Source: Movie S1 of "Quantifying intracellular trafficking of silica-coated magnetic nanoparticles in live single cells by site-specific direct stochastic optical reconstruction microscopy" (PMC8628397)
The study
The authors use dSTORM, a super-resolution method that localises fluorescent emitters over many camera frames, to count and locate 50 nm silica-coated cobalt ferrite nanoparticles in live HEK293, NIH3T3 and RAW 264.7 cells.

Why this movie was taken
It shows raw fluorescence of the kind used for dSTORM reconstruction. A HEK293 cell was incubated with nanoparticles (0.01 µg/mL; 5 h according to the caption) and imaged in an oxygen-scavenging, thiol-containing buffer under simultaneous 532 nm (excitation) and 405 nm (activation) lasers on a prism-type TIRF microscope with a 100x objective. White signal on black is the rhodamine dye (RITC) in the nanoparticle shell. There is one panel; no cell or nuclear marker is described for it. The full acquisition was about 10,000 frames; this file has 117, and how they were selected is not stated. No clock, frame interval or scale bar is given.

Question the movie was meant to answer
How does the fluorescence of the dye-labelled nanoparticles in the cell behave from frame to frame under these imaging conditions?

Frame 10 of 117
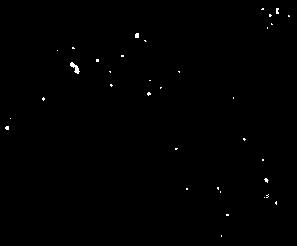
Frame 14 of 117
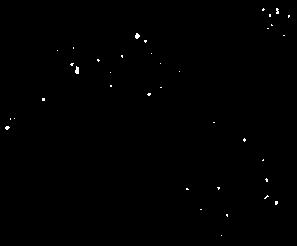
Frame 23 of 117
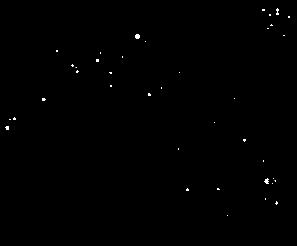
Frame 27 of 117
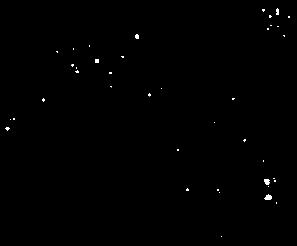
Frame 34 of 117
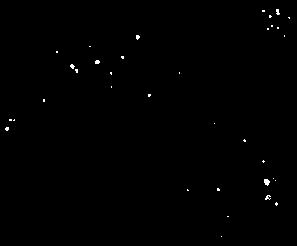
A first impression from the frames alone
Large emitters break into fragments or hollow outlines instead of shrinking to their centres. A single diffraction-limited spot fading through a display threshold should contract toward its peak. The lower site of the lower-right group instead is a few specks at 10 and a broken hollow outline at 34. The upper site splits into separated specks between 42 and 51, and the upper-left cluster becomes a filigree at 83. This suggests a broad, flat emission profile near threshold, as from an extended particle cluster. A ring-like image of a particle moving out of focus, or local background subtraction before display, could also produce it. Which applies decides whether these are large clusters, axially moving vesicles or processed images.

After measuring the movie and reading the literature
Bright nanoparticle spots fragment in a black-and-white movie
In a movie reduced to pure black and white, three of the largest nanoparticle spots sometimes crumble instead of shrinking, most likely because they are broad groups of overlapping particles near the cutoff, and the paper's own super-resolution figure already splits two of them into several particles.

The decisive test cannot be run. The file is a black-and-white mask with no value between 51 and 96, so there are no brightness profiles to fit. Everything below concerns outlines, in one cell, at three sites.

The cell holds rhodamine-labelled silica particles whose dye blinks. Most spots swell and shrink as compact patches. At the lower of two large lower-right sites, 7 of 24 usable frames contain holes; six isolated spots have none in 497 site-frames. At matched size (14-22 pixels) the count is 3 of 11 against 0 of 158; for larger masks it is 4 of 8 against only 0 of 8. The 'hollow outline' is a notch on the right while the left core stays lit.

The other two sites are weaker. The upper site has no holes in 48 frames and splits in four, not the 13 I first counted: the rest came from a separate dim spot. The upper-left pair becomes threads around frame 83 but is usually two compact patches. By how neatly masks nest inside one another, only the lower site (0.845) lies below the isolated range (0.904-0.949).

In simulated noisy thresholding, a compact diffraction-sized spot never breaks. Wide flat profiles get holes, overlapping spots split, and a clean ring is too ragged. The noise levels were assumed. This argues for a broad source at the lower site, but a wide blur would do as well as a group. Signs of independent lobes are slight: the right lobe is lit alone in three of 57 frames.

The best evidence for groups is in the paper. Figure 1 shows the same cell, and its inset is exactly the two lower-right sites; super-resolution puts more than one localization cluster in each blob. So the first reader's preferred reading is supported for two of three sites and already shown by the authors. The fragmentation is how such sites look through a hard cutoff. Hollow vesicles are not shown. A local or upper cutoff in the unreported processing remains possible: five of seven hole frames speak against an upper cutoff, two do not.

One lead remains. The two lower-right sites change together (r = 0.59, highest of 171 pairs), which independent dye switching would not cause. The link is one pair chosen after looking, disappears in frames 37-53, and is near zero between their far halves. A local out-of-focus glow is a possible, untested cause.

The other two movies cannot test any of this, and the supplement's images could not be opened. The original camera stack would settle it.

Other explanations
1. Single in-focus diffraction-limited particle (<5%): no holes or pieces in simulation; isolated spots, 0 holes in 497.
2. Clean defocus ring (about 5%): the ring model gives a perimeter ratio of 2.4-2.9 against 1.4-1.6 measured at the lower site, and the core stays lit.
3. Broad, non-ring defocus blur or a vesicle moving in depth (about 15%, may coexist): a wide Gaussian fits the lower site's holes as well as a group does. Evidence against shared motion: the coupling is uneven within the sites. No z data.
4. Local threshold, background subtraction or an upper cutoff (about 10%): an upper cutoff should hollow the steady core at peak size. In 5 of 7 hole frames (28-34) the hole lies away from the most-often-lit pixels, and the largest mask (33 px, frame 27) is solid. Against my reading: in 2 of 7 (frames 6, 11) the hole is among the most-often-lit tenth of pixels, and holes occur at 29-31 px. Not excluded; processing is not described in the text read.
5. Compression alone (<3%): ringing stays below 51.

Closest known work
Nearest: PMC8628397 (source, opened). Same cell and two of the same three sites, resolved into several particles. Left over: the frame-by-frame look under a hard cutoff, a display effect, and the tentative coupling of the two sites.
PMC4466362 (opened, selected passages): STED of silica particles in A549 cells; 10% of detected 85 nm-particle objects exceeded 150 nm and were treated as agglomerates, up to 578 nm. Same idea; other cell and method, not a blinking time series.
PMC6350623 (opened, selected passages): silica-coated iron particles in stem cells, clustered and much larger.
PMC6884466 (opened, selected passages): dSTORM resolves virions seen as clusters by conventional microscopy.
PMC5959943 (not opened, search listing only): overlapping emitters as a known localization problem.

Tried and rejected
Grey-level profile fitting: impossible. Stable ring: rejected. Field-wide flicker: 171 pairs average r = 0.01. Upper-left with the isolated spot 25 px away: r = -0.01. My claim that the upper site splits in 13 of 48 frames: withdrawn, 4 of 48. The lower-right perimeter ratios in checks for the upper site also include that separate spot and are not relied on. Nestedness as a marker of all three sites: failed, only the lower site stands out. Movie S3 as a replicate: not comparable. Order caveat: Figure 1 was seen before the quantitative controls, so they were not blind.

